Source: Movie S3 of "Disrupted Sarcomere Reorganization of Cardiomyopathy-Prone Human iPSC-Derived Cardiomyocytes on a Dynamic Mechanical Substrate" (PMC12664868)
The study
The authors culture single cardiomyocytes derived from human iPSCs, wild-type or BAG3 knockout (BAG3-/-; BAG3 mutations are linked to dilated cardiomyopathy), on shape memory polymer substrates. These are either static (unstrained) or dynamic (pre-stretched to 40% strain, recovering their shape at 37 °C over about 5 h). They compare sarcomere organisation and contractile function.

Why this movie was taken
It is one of four example recordings (two genotypes by two substrates) for motion-tracking analysis of contractile activity. It should show a single BAG3-/- cardiomyocyte on a static substrate. Single panel, transmitted light (brightfield in the methods), no fluorescent marker. The functional recordings were made 24 h after the switch to 37 °C, at 41 frames per second for 10 s; the playback timing of this 293-frame file is not stated. No scale bar or clock.

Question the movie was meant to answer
How does a single BAG3-/- cardiomyocyte on an unstrained substrate move over time, in rate, speed and timing of any contraction and relaxation?

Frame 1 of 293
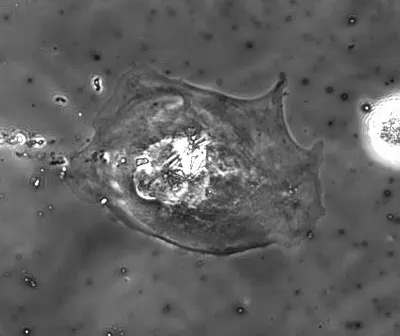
A single human iPSC-derived cardiomyocyte is spread and anchored on an unstrained substrate, and the experiment asks how well its contractile machinery works without BAG3. In such cells, spontaneous depolarisation opens calcium channels, the sarcoplasmic reticulum releases more calcium, and calcium binding to troponin lets myosin pull on actin so that sarcomeres shorten. Calcium removal, largely by SERCA, then allows relaxation, helped by elastic recoil of titin and of the stretched adhesions. BAG3 is a co-chaperone that works with HSP70 at the Z-disc to clear force-damaged proteins such as filamin (PMC10262806), so its loss might weaken or disorder myofibrils; genotype here comes from the file order, not the image.

The cell carries standing tension: on the flank facing the rounded cell its margin bows inward between pointed corners, as expected where cortical actin spans discrete adhesions, whereas the opposite long margin bulges outward along a dense curved edge. Faint curved fibres sweep around the cell body and are probably myofibril or stress-fibre bundles, though no striations can be resolved. The thick, highly refractile centre probably holds the nucleus and crowded organelles; its needle-like inclusions cannot be identified without a label. The nearby rounded, bright cell is probably detached or dying. One frame cannot tell whether this cardiomyocyte is relaxed, mid-beat or quiescent; displacement of the central granules should reveal that.

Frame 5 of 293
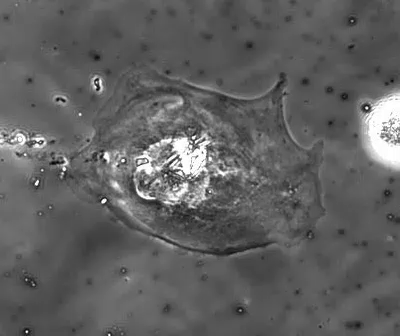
The cardiomyocyte is mechanically quiet over this interval. The central granules and needle-like inclusions keep their positions relative to the anchored corners, and the inward-bowed margin holds its curvature, so no net sarcomere shortening or re-lengthening can be detected. Slight changes in fine texture around the centre are no larger than compression flicker.

The frame-to-frame motion fits a recording at 41 frames per second thinned to 24 in real time, so these four frame steps probably cover about 0.17 s. In other single hiPSC-derived cardiomyocytes the contraction stroke takes about 0.16–0.45 s (PMC3984432), so a vigorous stroke under way should already have shifted the granules. The likeliest state is therefore rest between beats, with cytosolic calcium low and troponin–tropomyosin limiting cross-bridge formation, while non-muscle actomyosin and adhesions probably hold the standing tension. A brief hold at peak shortening, or a cell that does not beat at all, remains possible. Nothing here yet speaks to an effect of BAG3 loss.

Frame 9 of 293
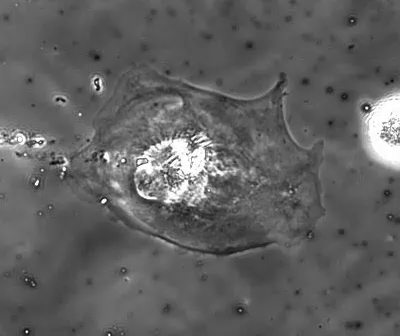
The cardiomyocyte has left its quiet state and contracted, which supports the earlier reading of rest and rules out a non-beating cell. Over two to three frames, roughly 0.1 s, the cytoplasm around the thick centre is drawn inward from nearly every side, by about half a percent of the cell's length. The needle-like inclusions on the upper flank move inward as a group and tilt apart, radial ridges appear along the edge of the centre, the dark gap within its refractile lobe narrows, and the granular cytoplasm beside it brightens.

Convergence on the centre is what calcium-activated myofibrils arranged around the nucleus would produce as they shorten; the brightening may partly reflect a thicker, refocused centre, but refocusing alone would not pull the surrounding cytoplasm inward. The two long margins are drawn in slightly, while the pointed corners do not move, so the adhesions there hold and probably bear the load. The side of the centre near the boxy inclusion moves less than half as far as the opposite side. Uneven motion could reflect myofibril layout or disorder from BAG3 loss; this cell alone cannot separate them. A return to the earlier shape would confirm a full beat.

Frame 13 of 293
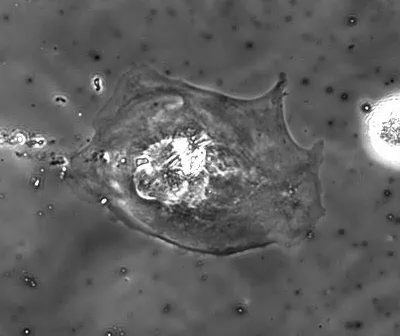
The cardiomyocyte is relaxing: within four frames, roughly 0.17 s, it has undone about three quarters of the inward pull present at frame 9. The cytoplasm around the thick centre moves back outward, the dark gap within the refractile lobe reopens, the radial ridges along the upper edge soften, and the bright granular cytoplasm beside the centre dims toward its earlier look. The needle-like inclusions on the upper flank begin to fold back from their splayed arrangement.

This direction and speed fit calcium being pumped away by SERCA and sodium–calcium exchange, cross-bridges detaching, and titin, the cytoskeleton and the stretched adhesions recoiling. The side of the centre near the boxy inclusion again moves least and the pointed corners stay put, so the relaxing region is the same one that contracted. Recovery is not complete: a small inward displacement remains, as expected if the last of the return is slower. The contraction peaked near frame 9, so this cell's return is slower than its stroke; whether BAG3 loss contributes cannot be judged from one beat.

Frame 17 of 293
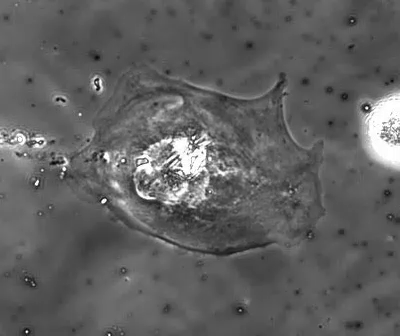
The cardiomyocyte is finishing its relaxation, and the motion is now small and slow. Between frames 13 and 17 the cytoplasm around the thick centre moves outward by only about a fifth of the original inward pull, and about a tenth remains. The needle-like inclusions on the upper flank return to their resting V-shaped arrangement, dark lines stay open across the refractile lobe, and the ridges along the upper edge soften further. The boxy inclusion and the pointed corners hold their places.

SERCA and sodium–calcium exchange are probably taking cytosolic calcium to its resting level, so the last cross-bridges detach while titin and the attached cytoskeleton pull the perinuclear region back. The slowing would suit a shrinking restoring force as rest approaches, or viscous drag within the crowded centre. A sustained low-level contraction could look similar over so short a time, and the sharpness of the inclusions is not a measure of shortening. A stable resting shape and a repeat of the same cycle would settle it.

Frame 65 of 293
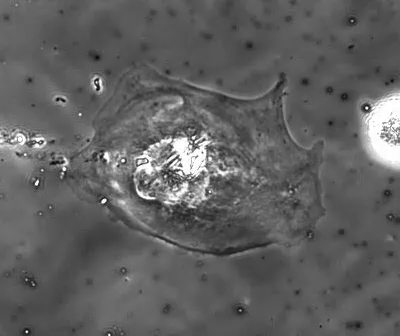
The cardiomyocyte is beating repeatedly: since frame 17 it has contracted three more times, with peaks near frames 24, 40 and 55, and by frame 65 it is back in the resting shape it held at frame 17. Together with the peak near frame 9, beats come every 15–16 frames, or about 0.65 s if the file plays in real time at 24 frames per second. In the third of these beats the cell is only starting to move at frame 53; by 55 the edge ridges have sharpened, the upper needles have splayed and the adjacent granular cytoplasm has brightened. The pull recedes from 57 and is nearly gone by 61–62.

The fast onset fits a synchronised calcium release that switches on many cross-bridges together; the slower return fits calcium reuptake and cross-bridge detachment. In every beat the cytoplasm converges on the same centre and the long margins are drawn in slightly while the corners stay fixed, so the myofibril layout probably sets a repeatable pull that loads the corner adhesions. Recovery without visible residual shortening argues against contracture; any BAG3 effect needs controls.

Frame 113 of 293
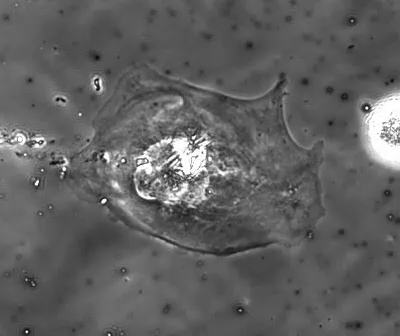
The cardiomyocyte has contracted and recovered three more times, peaking near frames 70, 85 and 101, and at frame 113 it is at the end of its rest, essentially in the shape of frame 65, with no visible residual shortening or slippage of the adhesions. In the last of these beats the cell rests near frame 97, the needles and edge ridges begin to splay by 98–99, and the pull peaks near 100–101. It recedes clearly by 103, then creeps back to rest by about 107–109.

This timing fits rapid calcium-triggered cross-bridge recruitment, then relaxation that probably slows as calcium is cleared and elastic recoil runs down. The beats remain 15–16 frames apart, as before, so a steady pacemaker-like rhythm continues, at about 93 per minute if the file plays in real time.

The repeatable local pattern suggests stable myofibril coupling over these beats. BAG3's protein-clearance role probably acts over hours or longer, so stability here does not show that its loss is harmless.

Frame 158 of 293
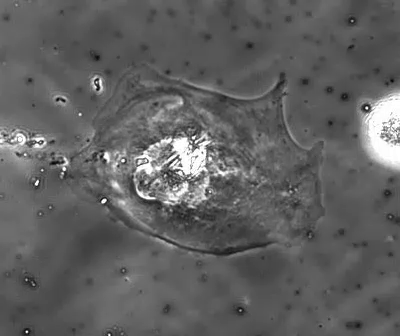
The cardiomyocyte has contracted and relaxed three more times, peaking near frames 116, 132 and 147, and at frame 158 it rests in essentially the same shape as before, with its corner adhesions unmoved. In the last of these beats it is still relaxed through 142–144. By 146 the upper needles splay, ridges sharpen along the edge of the centre, and the granular cytoplasm beside it brightens. The pull persists at 148, recedes at 150 and is largely gone by 152–154, so onset is again faster than recovery. That asymmetry fits abrupt calcium release followed by slower calcium removal and cross-bridge detachment.

The beats keep their 15–16 frame spacing, about 0.65 s in real time, which strengthens the case for steady pacemaking. Spontaneous hiPSC-derived cardiomyocytes can sustain such a rhythm through their own membrane and calcium clocks, though the movie reports neither voltage nor calcium. Repeated full recovery argues against contracture building over these beats, but an effect of BAG3 loss still requires comparison with wild-type cells.

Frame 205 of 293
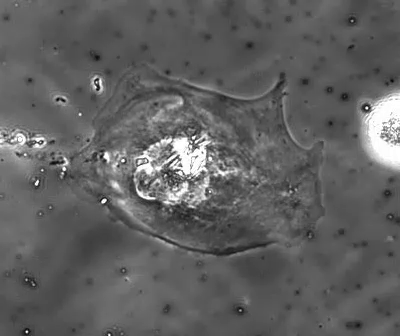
The cardiomyocyte has contracted and relaxed three more times, peaking near frames 163, 179 and 195, and its beat remains repeatable and recoverable. Around the last of these it rests through 191; by 193 the upper needles have splayed and the edge ridges sharpened, with deformation strongest near 195. The ridges recede from 197 to 199 and are nearly at rest by 201, while the corners stay anchored. At 205 the cell is fully relaxed: the dark lines in the refractile lobe are as open as at 158 and 189, so no residual pull on the thick centre can be detected shortly before the next beat is due.

The spacing is still 15–16 frames. In real time the stroke takes roughly 0.1 s and the return roughly 0.3 s, so about a third of each 0.65 s cycle is left near rest. That pause gives SERCA and sodium–calcium exchange time to empty the cytosol of calcium, which probably explains why shortening does not accumulate. Nothing suggests progressive weakening, and BAG3's contribution remains unresolved.

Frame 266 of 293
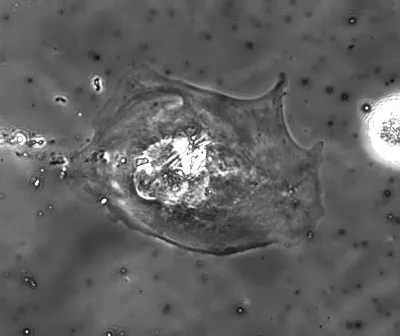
The cardiomyocyte has beaten four more times with the same pattern, peaking near frames 210, 226, 242 and 257, and its resting shape at frame 266 closely matches 205, with the corner adhesions still anchored. Around the last of these beats it rests through 252–254, then the needles splay and the edge ridges sharpen by 256. The pull peaks near 257–258, fades at 260 and is largely gone by 262, consistent with rapid calcium activation and slower cross-bridge detachment. The dark lines within the refractile lobe are again open by 266, which fits elastic return of the thick centre and gives no sign of lasting damage.

The interval stays at 15–16 frames with no pause or skipped beat, about 0.65 s per beat in real time. The size of the deformation is also the same from beat to beat within a few percent, which fits a similar calcium release and a similar number of active cross-bridges each time. A stable rhythm and amplitude over seconds do not isolate BAG3's effect.

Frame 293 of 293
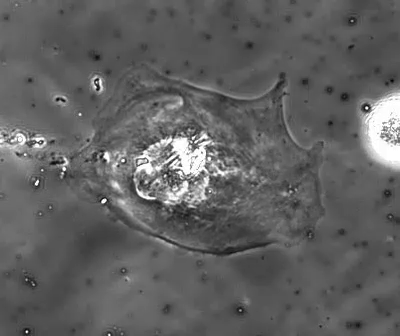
The cardiomyocyte ends the recording late in relaxation. Since frame 266 it has contracted twice, peaking near 273 and 288. It rests through 285, then by 287 the upper needles splay and ridges sharpen along the edge of the centre. This contracted state holds at 289, recedes by 291 and is mostly gone by 293, where about a fifth of the inward pull remains; the recording stops before this beat has finished, probably with the last cross-bridges detaching and the thick perinuclear region recoiling. The refractile lobe's dark gap, closed at 289, has already reopened. The corner adhesions again stay put.

The spacing of these beats is still 15–16 frames, so the rhythm holds to the end. The uneven size of successive motion steps fits 41 frames per second thinned to 24 in real time, which makes this file about 12 s long and the rate about 93 beats per minute; it sits uneasily only with the stated 10 s. Repeatable and recoverable contraction is established; whether BAG3 loss alters its force or speed needs matched wild-type cells.

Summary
This presumed BAG3-/- cardiomyocyte beats rhythmically, drawing its cytoplasm inward toward the perinuclear region while its corner adhesions stay put. Calcium release probably activates many cross-bridges together, then calcium removal, cross-bridge detachment and elastic recoil restore rest. The movie holds 19 contractions, with onsets near frames 7, 22, 37, 53 and so on to 286, one every 15.5 frames with no pause or skipped beat.

Each stroke takes about three frames from first motion to peak. Most recovery follows within about seven, with slower settling until the next beat. The lobe's dark gap closes in each beat and reopens during relaxation. Cytoplasm converges on the centre from nearly every side, least on the side near the boxy inclusion, and by only about half a percent of the cell's length; the long margins are drawn in by less than half as much. This is more than refocusing. Beat size varies by about 4% with no downward trend, and no contracture is visible.

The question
The movie answers most of this. The rhythm is a regular beat about every 15.5 frames, with rapid contraction, slower relaxation and a short rest, as frames 191–201, 252–262 and 285–293 show. Timing can be recovered: successive motion steps vary in a pattern that repeats every 24 frames, as expected if 41 frames per second were thinned to 24 in real time. On that basis the period is about 0.65 s (93 beats per minute), the stroke about 0.12 s, the return about 0.3 s, and time above half-maximum about 0.2 s. This implies a 12 s file rather than the stated 10 s. Without a scale bar, speed cannot be given in physical units.

In the paper's other example movies, each a single cell and all 293 frames long, beats come about every 56 frames (wild-type, static), 38 (wild-type, dynamic) and 40 (BAG3-/-, dynamic), so this cell is the fastest of the four. Its beat is also briefer than the wild-type static cell's (half-width about 5 against 9 frames), but faster beating alone can shorten a beat. One cell per condition says nothing firm about BAG3.

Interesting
First, the rhythm varies by less than a frame and, at about 93 per minute, is faster than the 12–66 per minute reported for 13 single hiPSC-derived cardiomyocytes (PMC3984432). The four example cells beat at different rates, which argues against one shared external pacing rate and favours an intrinsic pacemaker. I am confident of the regularity but less of the cause. Calcium or voltage imaging, with and without If block, would test it.

Second, the interior converges while the corners do not move and the long margins between them draw in only slightly. This suggests that little external shortening is allowed and much of the force is borne by the corner adhesions. I am moderately sure, because motion only reports strain, not force. Traction force microscopy on compliant gels, combined with labelled α-actinin and vinculin, would show where force goes.

Third, needle-like inclusions cluster in the thick centre and are pulled inward and tilted apart with each beat. They might be crystals, folded membrane, dense fibre bundles or protein deposits linked to poor clearance; the last is a guess, and I have low confidence in any identity. Polarised light, filamin and p62 staining, electron microscopy, and comparison with wild-type and BAG3-rescued cells could distinguish these.

